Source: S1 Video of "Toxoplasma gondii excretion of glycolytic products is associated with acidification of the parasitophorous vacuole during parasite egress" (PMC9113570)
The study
Toxoplasma multiplies inside human cells within a membrane-bound parasitophorous vacuole and must leave it and the host cell (egress). The authors measure the pH inside single vacuoles around egress and test which parasite proteins influence it.

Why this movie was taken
It is part of the basic description of induced egress. A human foreskin fibroblast is infected with RH-RatpH parasites (wild-type RH background), which secrete ratiometric pHluorin, a pH-sensitive GFP, into the vacuole. Ionomycin, a calcium ionophore, is used to induce egress. Single panel: the false-coloured 410/470 nm excitation ratio, which is lower at more acidic pH. No colour key is visible in the frames; outside the sensor the ratio may be only noise. The printed clocks give one time per excitation channel and run from 0 to about 2 min over 41 frames (about 3 s per frame on average; the caption says 2.5 s). Imaging was normally paused after five baseline frames to add the inducer; whether this file includes them is not stated. No scale bar.

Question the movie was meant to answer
Does the ratio signal in the vacuole change over time with ionomycin, and if so, when and where?

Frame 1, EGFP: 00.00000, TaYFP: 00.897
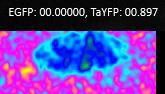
The Toxoplasma parasites sit inside an apparently intact parasitophorous vacuole within a fibroblast, and their secreted pHluorin marks it as one compact oval compartment with a coherent ratio, sharply set off from the speckled surroundings, where there is too little sensor for the ratio to mean anything. The parasites divide inside this vacuole, enclosed by its membrane. Other work shows that this membrane has pores passing molecules up to about 1.3-1.9 kDa (PMC10936148), so resting vacuole pH probably stays close to that of the host cytosol, while a protein the size of pHluorin is retained.

Ionomycin should raise parasite calcium. From other studies, this activates calcium-dependent kinases, which trigger microneme secretion and gliding motility. Among the secreted proteins is the pore-former PLP1, which helps breach the vacuole membrane and works better in acid (PMC4223073). The experiment therefore asks whether the lumen's pH shifts before the parasites leave.

The ratio is already uneven. Colour keys in this study's companion movies appear to use the same map, and by them the interior has a lower ratio than the rim, with two small central patches lower still. Lower ratio would mean more acidic, but weak signal at the edge, sensor packed between parasites or sensor still in their secretory pathway could also explain it. Single parasites cannot be resolved, and this frame may precede ionomycin, so it serves only as the starting reference.

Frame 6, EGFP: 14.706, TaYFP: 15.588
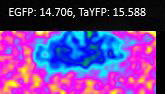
The vacuole still holds its sensor and shows no sustained pH response over these 15 seconds. Its pHluorin signal keeps nearly the same outline and stays within the same ratio range, so nothing here suggests that the membrane has leaked or that parasites have left.

Inside, the lower central patch recurs in nearly the same place, and a second patch stays near the vacuole's upper part. They probably reflect a real feature of the vacuole, perhaps sensor pooled between parasites. Smaller patches on either side come and go from one time point to the next, so their presence now is not yet a trend. Slight parasite movement could contribute, because the two excitations are taken about 0.9 s apart, as could noise.

The clock runs evenly with no visible pause after five frames. The movie may therefore begin after ionomycin, with calcium signalling still upstream of any lumen change, or the pause may simply not be recorded.

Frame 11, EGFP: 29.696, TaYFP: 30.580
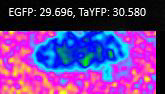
The vacuole keeps its sensor, but its lumen may be starting a slow, patchy ratio shift. The lower central patch recurs at every time point in the same place and is stronger than at 15 s, though it fluctuates. The patch on the left, faint until about 21 s, is clearer at the last three time points and now broad. Both move further from the rim toward lower ratio, the acidic direction if the keys of the companion movies apply here.

If real, the shift could reflect proton or ion movement into or out of the lumen as ionomycin-driven signalling builds. It is slight, though, and the sensor-poor surroundings dip together with the vacuole at this time point, so part of it is probably a fluctuation of the whole field. The patch on the right still flickers, and the upper patch is no longer at the vacuole's upper edge.

The vacuole's outline is essentially unchanged, and no parasite visibly leaves. Any early pH change would thus precede detectable loss of sensor through the membrane, but it needs to persist to count.

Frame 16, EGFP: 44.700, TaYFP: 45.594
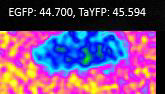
The vacuole still holds its sensor, but the lumen-wide shift I suspected at 30 s has not held up. The broad left patch stayed visible to about 39 s, then broke up and shrank, and the right-hand one strengthened at 36-39 s and faded again. Averaged over the vacuole, the ratio is back at its starting level. Only the lower central patch recurs throughout, lengthening and shortening without a trend, so it probably marks a lasting pocket of sensor between parasites.

The vacuole's left end has likewise only returned to its starting values. The return at 42 s came with a rise of similar size in the sensor-poor surroundings, so it says little about local pH.

Ionomycin, if already present, has therefore not yet produced a clear, coordinated lumen response. The visible outline is nearly unchanged, with no parasite seen leaving. The patches keep to the same places, so the parasites are probably still at rest. The vacuole meets the top of the field, so its full boundary may not be visible.

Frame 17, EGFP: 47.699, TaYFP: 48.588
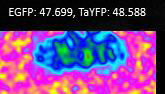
The vacuole's lumen now changes in several places at once, the strongest candidate yet for a coordinated response. Within 3 s the left patch expands several-fold, the lower central patch gains a core still further from rim values, and the right patch widens beside a new smaller one. The ratio falls along the vacuole's whole length, including both ends, and by about twice as much as in the surroundings. By the companion movies' keys this is the acidic direction, as expected if protons or other ions enter the lumen downstream of calcium. One time point doesn't rule out flicker.

Narrow, oblong pockets of rim-like ratio interrupt the upper vacuole beside streaks shifted the other way. Pockets sat at the same places in several time points between 18 and 42 s, so they don't show that motility has begun; they may be parasite bodies holding little sensor. The lower central patch also keeps its place, which suggests that the parasites are still largely at rest.

The outline is largely kept and no parasite visibly leaves, so if the shift persists, it precedes any obvious rupture.

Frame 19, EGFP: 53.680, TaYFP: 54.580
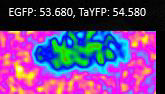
The vacuole's lumen now shows its broadest ratio shift so far, but it got there unevenly. At about 51 s the left and lower central patches shrank while the right one gained the strongest core; the surroundings rose slightly at that moment too, so part of the dip was field-wide. By 54 s all three had spread and largely joined into a network across the middle, and the far left end is shifting the same way. Clearly shifted values now cover more than a third of the interior, against about 6% at most before 48 s. This favours a developing lumen-wide response over isolated flicker, though it still has to last.

The shift goes away from the values of the surroundings, so thinning sensor cannot produce it. Proton or other ion flux following ionomycin-driven calcium signalling could; by the companion movies' keys the lumen is turning more acidic. One oblong rim-like pocket in the upper left persists in place and may be a parasite body holding little sensor.

The vacuole still holds its sensor within nearly the same outline, and no parasite visibly leaves.

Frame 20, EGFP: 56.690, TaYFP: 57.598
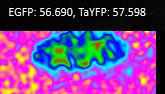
The vacuole's ratio shift has lasted another time point and deepened. Where only small traces of the most shifted values showed at 54 s, distinct cores now occupy two sites in the left block, one in the lower centre and one in the upper right. Gains at separate sites, all toward lower ratio, strengthen the case for a lumen response, probably acidification through proton or other ion flux downstream of calcium.

The response isn't uniform. A narrow rim-like cleft now cuts in from the lower edge between the left block and the lower centre, and part of the far left stays near rim values. The upper-left pocket has largely filled in, which weakens its reading as a parasite body; another, near the right end, remains. Pockets opening and closing within 3 s could mean parasites beginning to shift and displace sensor, but individual bodies can't be resolved.

The vacuole keeps its sensor within nearly the same outline, and no parasite visibly leaves.

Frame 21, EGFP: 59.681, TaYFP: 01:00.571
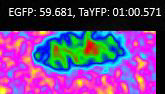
The vacuole's lumen holds its broad ratio shift for a third time point, and the shift is still spreading. Clearly shifted values now cover nearly two thirds of the interior, against under half at 57 s, and the average falls further along most of the vacuole. The small upper-right core has expanded several-fold toward the vacuole's centre, into the largest and most strongly shifted region so far. The cleft beside the left block has narrowed and moved away from rim values, and the right-end pocket has partly filled.

The lower-left core has faded and the lower-central one has gone, leaving a weaker streak nearby. The extent of the shift grows while its peaks move, which would fit continuing proton or other ion flux that acidifies the lumen, read through spaces that parasites or noise rearrange.

The far left still lags near rim values. The vacuole retains its sensor as a compact compartment, its lower edge only slightly reshaped, and no parasite visibly leaves.

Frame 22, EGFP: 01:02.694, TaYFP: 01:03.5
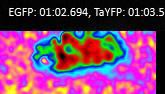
The vacuole's lumen undergoes its largest and fastest ratio shift so far: within about 3 s the average falls nearly three times as far as in the previous step, and the strongly shifted values spread from a few cores to most of the middle, with new extremes mainly in the left block. A one-directional change this broad is hard to explain by parasites moving between exposures, so proton or other ion flux into the lumen is more likely. Earlier work with a different pHluorin reported a moderate drop in vacuole pH after a calcium ionophore (PMC4223073), which fits the acidic direction read here from the companion movies' keys.

Calcium-activated parasites are probably starting to move. The upper-left edge is newly notched, and a small, sharply bounded pocket at the lower left jumps to surroundings-like values beside the strongly shifted block. Such opposites are what a sensor-bearing region shifting between the two exposures would leave, and none this strong appeared before; local loss of sensor is the alternative. The far left otherwise partly joins the shift. A rounded, less-shifted pocket inside the left block might be a parasite body. Most sensor remains enclosed, so rupture isn't established, and no parasite visibly leaves.

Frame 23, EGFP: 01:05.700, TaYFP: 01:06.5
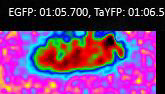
The vacuole's lumen reaches its lowest average ratio so far, and the far left, the region that lagged longest, has now joined fully. Nearly all of the interior lies in the clearly shifted range, from end to end. This favours a change in the lumen itself, probably acidification by proton or other ion flux, over local flicker. In this study's companion zaprinast movie, the vacuole's pH likewise falls until the point marked as egress.

The upper side goes the other way: the strongly shifted area at the upper left has returned toward rim values, leaving an edge of finger-like projections. At the upper right a new extreme core sits near a rim-like cleft that partly separates a small, shifted lobe at the right end. Such close opposites suggest parasites moving between exposures, so that core may not be true local pH.

The lower-left pocket has refilled, so it was not lasting sensor loss. The outline has crept outward slightly, most at the left, which could be the vacuole swelling, a first trace of leakage or blur from the stronger signal. The right lobe isn't evidence of a parasite leaving, and most sensor remains enclosed.

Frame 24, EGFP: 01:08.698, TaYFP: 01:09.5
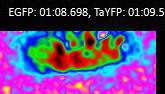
The vacuole is losing its compact form, probably because calcium-activated parasites have begun vigorous movement, and its membrane may be starting to give way. The intermediate-ratio zone now clearly spreads outward at both ends, by nearly a fifth of the vacuole's starting length at the left and about half that at the right, while the lower edge moves little. Sensor leaking into the host cytosol would do this, as would parasites pushing the vacuole outward; one time point can't separate them.

The upper side has split into finger-like lobes with clefts between them, and two small pockets near the right end reach surroundings-like values. Extreme cores in the left block and upper middle lie close to opposite-going clefts, as expected if parasites move between exposures, so these values aren't reliable pH.

The far left has returned part of the way toward rim values but keeps most of its shift, and the middle remains strongly shifted, so the acidic change still spans the vacuole though its average has begun to turn back. No individual parasite can be seen leaving.

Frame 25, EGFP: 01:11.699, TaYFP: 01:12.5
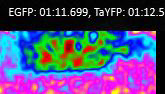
The vacuole abruptly loses about a third of its ratio shift while its contents rearrange, which suggests that its membrane is now failing. The strongly shifted band through the lower middle breaks into scattered patches within 3 s, and the most extreme values vanish, though a few strong cores remain. A breach would let the lumen equilibrate with host cytosol and sensor escape, giving this kind of reversal. Parasites moving between exposures could scramble the pattern, but would less easily raise the average.

The right end has narrowed into a slender projection reaching into the outer zone, and a small patch is nearly separated at the left. These may be parasites pushing outward, or sensor carried with them, but no parasite body can be identified.

Intermediate ratios beyond both ends persist and reach further, while the surroundings below the vacuole stay unchanged. A spread confined to the vacuole's long axis would fit sensor running along the elongated fibroblast, and strengthens the case for leakage over a one-frame fluctuation. Much of the sensor still remains in a central mass, so any leak is partial.

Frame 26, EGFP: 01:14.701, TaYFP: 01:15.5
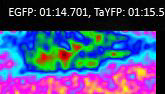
The vacuole's contents are coming apart, as expected if its membrane has opened and the parasites are moving separately. The single central mass at 72 s has split within 3 s: rim-like gaps now cut through its right half, and the upper left has largely lost its shift. A compact left-central block remains. Averaged over the vacuole, more than half of the peak shift has now been lost.

Several of the pieces are elongated and lie along the vacuole's long axis. The slender right-end projection has persisted and become a broader spindle with a shifted core, and another elongated piece sits below the gap. Their shape fits single parasites, perhaps outlined by sensor in their secretory pathway once the lumen's sensor thins, but trapped lumen could look similar. None has clearly left.

Intermediate ratios persist beyond both ends but not below the vacuole, supporting sensor leakage along the host cell. A strong core persists near the centre. With so much movement between exposures, the remaining values report lumen pH poorly.

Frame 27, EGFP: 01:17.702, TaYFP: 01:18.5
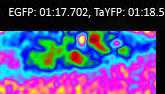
The parasites are probably now moving fast enough within the failing vacuole to outrun the measurement. Two sharply bounded spots, one in the upper middle and one near the right end, jump within 3 s to ratios like the sensor-poor surroundings, the former to the far extreme of that range, while a strongly shifted oblique band appears right beside it. Such neighbouring opposites are what a sensor-bearing body leaves when it shifts in the 0.9 s between exposures. Proton flux is unlikely to make pockets this small and opposed, so neither extreme should be read as pH.

The contents keep separating: a cleft from below nearly divides the left block from the central core, and the lower right edge is indented. The right-end spindle is now a short piece, so its identification as a parasite is less secure than I suggested. Upper-left values move toward the surroundings, consistent with further sensor loss, though displacement would do the same. Much sensor stays inside, and no parasite has clearly left.

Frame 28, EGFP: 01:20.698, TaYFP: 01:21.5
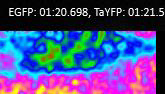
The vacuole is losing more of its ratio shift, and its contents are dividing into smaller, narrower pieces, as expected if parasites keep moving in a compartment that has probably breached. The two strongest cores of 3 s ago have gone, along with the surroundings-like extreme beside one of them. That pair vanishing together supports my view that it came from movement between exposures, not from proton flux.

Slender streaks now cross the upper middle, and a small oval lies below them. They may be parasites, or sensor squeezed between them, but none can be followed from the last time point. Two softer pockets near the right end still depart toward surroundings values, so movement there probably continues.

The left block keeps a moderate shift, so the reversal is incomplete. Equilibration with the host cytosol or thinning sensor could explain the decline. The lower right edge has partly refilled, so its indentation wasn't lasting loss. Much sensor remains, and no parasite has clearly left.

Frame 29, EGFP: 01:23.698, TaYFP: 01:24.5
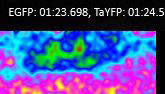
The vacuole continues to lose its ratio shift from the outside in, as expected if sensor is leaking out through a breached membrane and thinning at the periphery. The slender streak in the upper right has gone, leaving a broad area partway toward surroundings values. The right-end zone has also moved that way, and the left end has drawn in slightly. Parasites moving away could do the same.

The remaining shift lies mainly in the left block, whose strongest cores have faded, and in a curved band now joining it to the upper middle. The lower-central core has disappeared within 3 s, while a weaker upper-middle core has intensified beside a rounded, rim-like pocket. That pocket might be a parasite body, but movement between exposures could create the pair, so the core isn't reliable pH.

The small oval on the lower right persists in place, slightly enlarged, which fits trapped lumen better than a moving parasite. The lower edge holds, so sensor loss is incomplete, and no parasite has clearly left.

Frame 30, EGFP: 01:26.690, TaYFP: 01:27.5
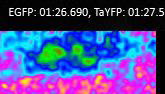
The vacuole's remaining ratio shift is breaking into separate islands while its margins keep fading, which fits patchy sensor retention in a breached compartment. The band linking the left block to the upper middle has parted within 3 s, and the rounded pocket I offered as a parasite body has largely been filled by the left block. The upper-middle core persists in place, weaker, without that opposite-going neighbour, so it was not purely a movement artefact.

The central decline has paused: the left block has regained a distinct core, and the lower-right oval is more compact and more shifted. The oval lies almost exactly where the lower central patch sat before the response; the vacuole's sensor zone has spread around it. That favours something stationary, perhaps a fixed pocket or residual body, over a moving parasite, though a fixed imaging feature can't be excluded.

The upper left and lower right edge move further toward surroundings-like values, and a narrow cleft opens from the top near the right end, probably through sensor loss or parasite displacement. A small spot beyond the lower right edge resembles background patches elsewhere, so it isn't evidence of a parasite leaving.

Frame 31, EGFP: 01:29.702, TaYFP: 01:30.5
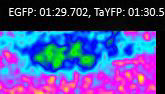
The vacuole's contents may be separating further: a gap partway toward surroundings values opens within 3 s between the main mass and the right end, and a small, compact island with rim-like ratios stands farther out. A parasite moving outward with its own sensor could look like this, but so could a leaked remnant or background fluctuation, and with one time point it isn't yet a departure.

The strongest cores have faded from all three remaining islands, so the pause I described in the central decline was brief. The islands themselves survive: the left block has split into lobes, while the upper-middle patch and lower-right oval stay in place. Local sensor retention therefore continues, and the fading could reflect equilibration with host cytosol or thinning sensor.

The lower left corner and the lower edge beside the oval also retreat, which suggests sensor loss or displacement there.

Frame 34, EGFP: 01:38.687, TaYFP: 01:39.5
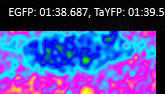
The vacuole loses the rest of its average ratio shift over these 9 s, as expected if its lumen is equilibrating with host cytosol through a breached membrane. Averaged over the original vacuole area, the ratio is back at its starting level, roughly 30 s after the low point. The left block narrows to an oblique bar by 93 s, weakens and breaks up by 96 s, and is now a few faint specks in a zone of mostly rim-like ratios. Several regions fade together, so movement alone explains it poorly. Thinning sensor could contribute, so the rise can't be read simply as pH recovering.

The lower-right oval briefly joins the upper-middle patch, dims, and is now a small, strong core, keeping within a few percent of the vacuole's length of the same place throughout. That steadiness fits a fixed pocket of lumen better than a moving parasite.

The gap at the right end has refilled with intermediate ratios, forming a continuous taper that absorbs the small island. The island was therefore not a departing parasite I can confirm. Much sensor stays within a bounded zone, so spreading is incomplete, and no parasite has clearly left.

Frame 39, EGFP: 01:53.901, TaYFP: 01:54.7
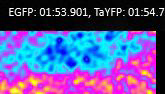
The vacuole has probably been losing sensor slowly, as expected if pHluorin escapes through the breached membrane. Between 99 and 111 s its average ratio drifts past the starting value toward that of the sensor-poor surroundings, while those stay nearly level. Equilibration with host cytosol alone would not carry it there, so thinning sensor explains this stage better.

The last step, at 114 s, looks like a collapse: every strong core vanishes and rim-like ratios shrink to small islands. But the surroundings rise by the same amount in the same 3 s, so most of this step is probably a change of the whole field, such as focus or illumination, and not sudden loss from the vacuole.

The contents kept rearranging beforehand: cores strengthened at 102 s and one remained at 111 s, and a cleft split the mass at 108 s and closed by 111 s, probably through continuing parasite movement. The lower-right oval blends into its surroundings at 111 s but shows again as an island in the same place. A patch at the upper right persists, possibly a parasite or trapped lumen. No parasite can be followed out.

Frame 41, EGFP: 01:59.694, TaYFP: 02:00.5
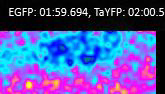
The vacuole's remains still hold sensor in pockets. By 117 s, shifted cores had reappeared in the left block and in the lower-right island, as the surroundings also returned to their usual level, and now each holds one small core within a larger rim-like area, with weaker strands between them. The lower-right island still sits where the lower central patch was at the start, so it probably isn't a parasite on the move; a fixed pocket or residual body is possible. The other islands may be trapped lumen or parasites carrying sensor. In this study's companion zaprinast movie, low-ratio areas after egress follow the dispersing parasites.

The upper-right patch has become an arc around a less-shifted centre, possibly a parasite outlined by sensor. Intermediate ratios still spread leftward along the vacuole's long axis, about 50 s after they first appeared, consistent with lasting leakage into the host cell.

Overall, the lumen's ratio fell from about 48 s, was lowest near 63-69 s, and returned to its starting average by about 99 s as the contents rearranged. Acidification followed by a probable breach fits this sequence. The acidic direction rests on the companion movies' keys, and parasite departure is not confirmed here.

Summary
Toxoplasma parasites occupy a membrane-bound vacuole in the fibroblast, where their secreted pHluorin reports lumen pH. In other studies, calcium signalling triggers microneme secretion and motility, and secreted PLP1 helps breach the vacuole membrane and works better in acid (PMC4223073). For about 45 s this vacuole kept a compact outline, an almost constant average ratio and patches fixed in place. From 48 s the ratio fell along the vacuole's length, and shifted patches joined across the middle by 54 s. The fall was steepest at 60-63 s and the average lowest at 66 s, when nearly the whole interior was shifted. At 63 s a notch and strongly opposed neighbouring values suggested that parasites had begun to move. Intermediate ratios crept outward at 66 s and spread clearly beyond both ends at 69 s, along the vacuole's long axis but not below it, and stayed there, as expected for sensor leaking into the host cell. From 72 s the shift broke up; the average regained its starting value by about 99 s, then drifted toward the surroundings as sensor probably thinned. Membrane breach is a likely explanation, but neither breach nor a departing parasite was directly seen.

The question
Yes. The vacuole's ratio changes: barely before 45 s, broadly from about 48 s, most strongly at 63-69 s, then reversing over about 30 s. Frames at 0, 54 and 66 s show the change, and those at 84 and 99 s the reversal. The fall begins along the vacuole's length, is strongest through the middle, and the far left catches up only at 66 s. It leads the clear spreading at 69 s by about 20 s, so it probably precedes a large breach. Companion movies print keys for what appears to be the same map, which makes this a falling ratio, that is acidification; the shift runs away from the surroundings' values, so thinning sensor can't explain it. Natural and zaprinast-induced egress there show falls in the same direction. This movie's pH scale and ionomycin timing are unmarked, there is no untreated control, frame-wide fluctuations move vacuole and surroundings together (as at 114 s), and late ratios are confounded by movement and thinning sensor.

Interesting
First, the fall was patchy, with the far left lagging until 63-66 s. Parasites may release protons or ions locally into poorly connected spaces. Confidence is low to moderate, since movement between exposures scrambles ratios. Simultaneous dual-channel imaging with a parasite membrane marker, and calibration with nigericin in pH-fixed buffers, would test this.

Second, the fall began about 15 s before the first notch and opposed values, and 20 s before clear outward spreading, while internal patches still held their places. The pH change could come before motility and help trigger breach, or early undetected movement could accompany it. The order here is fairly clear, its cause unknown. Blocking motility with cytochalasin D, and comparing PLP1 knockouts while tracking a second lumen marker, could separate them.

Third, one low-ratio patch in the lower vacuole was present at the start, was masked or scattered around the peak, and stood in almost the same place at 120 s. It may be a fixed pocket or a residual body, or a fixed imaging feature; a moving parasite is unlikely. Other late islands could be parasites carrying sensor, since in the companion zaprinast movie low-ratio areas follow the dispersing parasites. Separate parasite and vacuole-membrane markers, with photobleaching of the islands, would show what each contains.

